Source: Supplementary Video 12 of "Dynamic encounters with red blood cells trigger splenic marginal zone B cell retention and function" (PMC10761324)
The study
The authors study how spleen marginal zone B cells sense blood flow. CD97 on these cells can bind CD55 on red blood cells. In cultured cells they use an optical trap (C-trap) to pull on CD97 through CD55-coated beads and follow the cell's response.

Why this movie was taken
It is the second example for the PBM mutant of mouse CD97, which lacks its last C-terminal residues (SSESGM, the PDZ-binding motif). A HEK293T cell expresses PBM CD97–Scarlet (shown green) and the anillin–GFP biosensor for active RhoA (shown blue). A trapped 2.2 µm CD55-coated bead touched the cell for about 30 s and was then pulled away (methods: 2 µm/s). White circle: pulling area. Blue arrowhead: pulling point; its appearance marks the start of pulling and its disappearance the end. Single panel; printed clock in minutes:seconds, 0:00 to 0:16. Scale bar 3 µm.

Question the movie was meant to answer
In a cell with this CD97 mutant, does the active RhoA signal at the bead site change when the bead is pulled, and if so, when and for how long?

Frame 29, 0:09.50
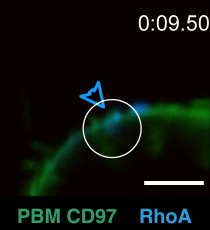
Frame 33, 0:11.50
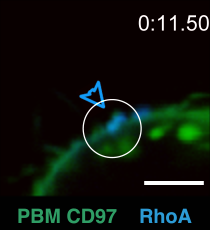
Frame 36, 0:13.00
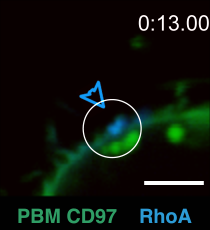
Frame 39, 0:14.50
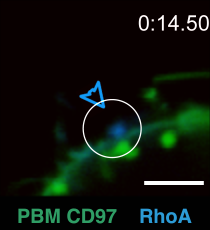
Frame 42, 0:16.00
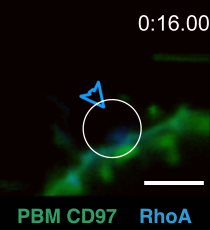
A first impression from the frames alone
A CD97-bearing spot outside the cell rushes toward the membrane and slows down, like a recoiling tether or filopodium. Seen: a spot appears several micrometres outside the cell at 13.0 s and approaches in successive frames, at roughly 2 µm/s at first and well below 1 µm/s by 15 s (rough by-eye estimate). An edge protrusion moves toward it and they nearly meet around 14 s. Known: released membrane tethers recoil fast and then slow. Inference: it could be the end of a tether or bent filopodium released from the unseen bead. The RhoA patch starts to fall at about 13.5-14 s, so the recoil may mark the end of force on CD97. A curved filopodium sweeping through the optical section could give the same converging spots.

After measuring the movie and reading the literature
Spot near cell: probably a swaying filopodium
In one cell, a bright dot that seems to rush toward the cell is most likely part of a thin, bent protrusion swinging through the microscope's plane of focus; a release of the pulled bead is not shown, but cannot be ruled out without the force record.

The tests that would settle this, a force trace and a z-stack, cannot be run: neither comes with the movie. What follows is one event in one cell, and the cause is inferred.

The spot is real. It appears outside the cell at 13.0 s, about 3.6 µm from the pulling point, moves at 2.0, 1.8 and 1.5 µm/s, then slows to about 0.7-1.1 µm/s, depending on which of two branches is followed. A protrusion on the cell edge moves toward it and the gap closes from 3.1 to 0.65 µm by 14.0 s.

The shape favours a bent filopodium swinging through one thin optical section. At 13.0 and 13.5 s there are two spots with no signal between them; at 14.0-15.0 s a ridge joins the structure; at 15.5 and 16.0 s there are two spots again, with little or nothing between. At 12.5 s nothing lies where the spot's own motion would put it, and it brightens afterwards, which suggests entry from another plane, although a spot moving faster than 5.2 µm/s could have come in from the top edge. Tips in this cell step about 2 µm/s before pulling starts, in two intervals matched by eye, and a second long protrusion moves away from the cell during the event.

Release of the pulled tether is less likely, but my first case against it was too strong. The spot sets out 61 degrees off the direction of the pulling point. Its inner branch stays 2.5 µm away, but the outer branch comes to about 1.2 µm in the last frame, where its position is uncertain. The arrowhead marking the pull is still drawn at the end, but it is a mark, not a force reading. RhoA peaks at 12.5 s and starts to fall at 13.0 s, the frame in which the spot appears. This coincidence counts for release, but RhoA had been levelling since 11.5 s, and the paper's pooled curve for this mutant also rises and falls.

None of the five other pulling movies shows such a spot; three are noisy. No figure in the paper shows this cell, and the text does not mention the spot. Sweeping and coiling filopodia are documented in HEK293T cells, at slower angular speeds.

I put swaying at 65%, ordinary filopodial retraction at 15% and tether release at 12%. Interest is low.

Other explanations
(a) Pulled tether released and recoiling, about 12% (raised from my first draft). FOR: speed falls; an exponential fits five points (tau 2.2 s), though hardly better than a line over so short a track; RhoA begins to fall in the same frame; the outer branch ends 1.17 µm from the arrowhead tip after 2.09 and 1.57 µm; a faster earlier phase from off-field is not excluded. AGAINST: first heading is 57 deg while the pulling point lies at 118 deg; the inner branch stays 2.5 µm or more away; the outer branch stays about 2.1 µm from the RhoA patch; no continuous in-plane line in frames 36-37; the arrowhead, whose disappearance marks the end of pulling, persists to the last frame. The arrowhead is a hand-placed mark, not a force reading; it is removed before the end in Videos 7 and 9 but stays to the end in 8, 10, 11 and 12. (b) A filopodium unrelated to the bead retracting or springing back in plane, about 15%. FOR: slowing, joins the edge. AGAINST: sudden appearance, later separation. (c) Free vesicle or debris, about 6%. FOR: isolated in frames 36-37. AGAINST: the edge protrusion moves toward it and a ridge joins them. (d) The bead or a display/compression artefact, about 2%. The bead is 2.2 µm and the spot about 0.6 µm; frames 36-42 are distinct.

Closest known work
PMC8960877 (opened) is nearest: free filopodia of HEK293T and other cells rotate, sweep, bend and coil in 3D, and optically extracted tethers behave like filopodia. Same: cell line and swaying/bending. Different: z-stacks over minutes, Lifeact label, mean 0.4 deg/s, far slower than the apparent motion here. Left as new: only one faster apparent event in a single plane, which is not a finding. PMC10761324 (opened): the source; reports the PBM RhoA rise and fall, not the spot. PMC6689027 (search abstract only): pulling on filopodia tips with trapped beads gives sustained growth. PMC8191316 (abstract only): CD97-CD55 structure. My searches returned no paper measuring fast recoil of released cell tethers; that recoil is general knowledge here, not a tested citation.

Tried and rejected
My first draft said the spot never comes within 2.49 µm of the pulling point. That holds only for the inner branch; following the outer branch gives 1.17 µm, so the claim is withdrawn. "It must have come from another focal plane" is also weakened: entry from the top edge at 5.2 µm/s or faster is possible. Automated tracking failed its positive control. Row-centroid jitter did not discriminate and is not used. The exponential fit does not discriminate. The first RhoA measure was contaminated by the arrowhead and redone with it masked. The blue-pixel count for a remaining arrowhead also picks up RhoA spots (197 px in Video 7, where no arrowhead is seen), so the frames themselves were used.

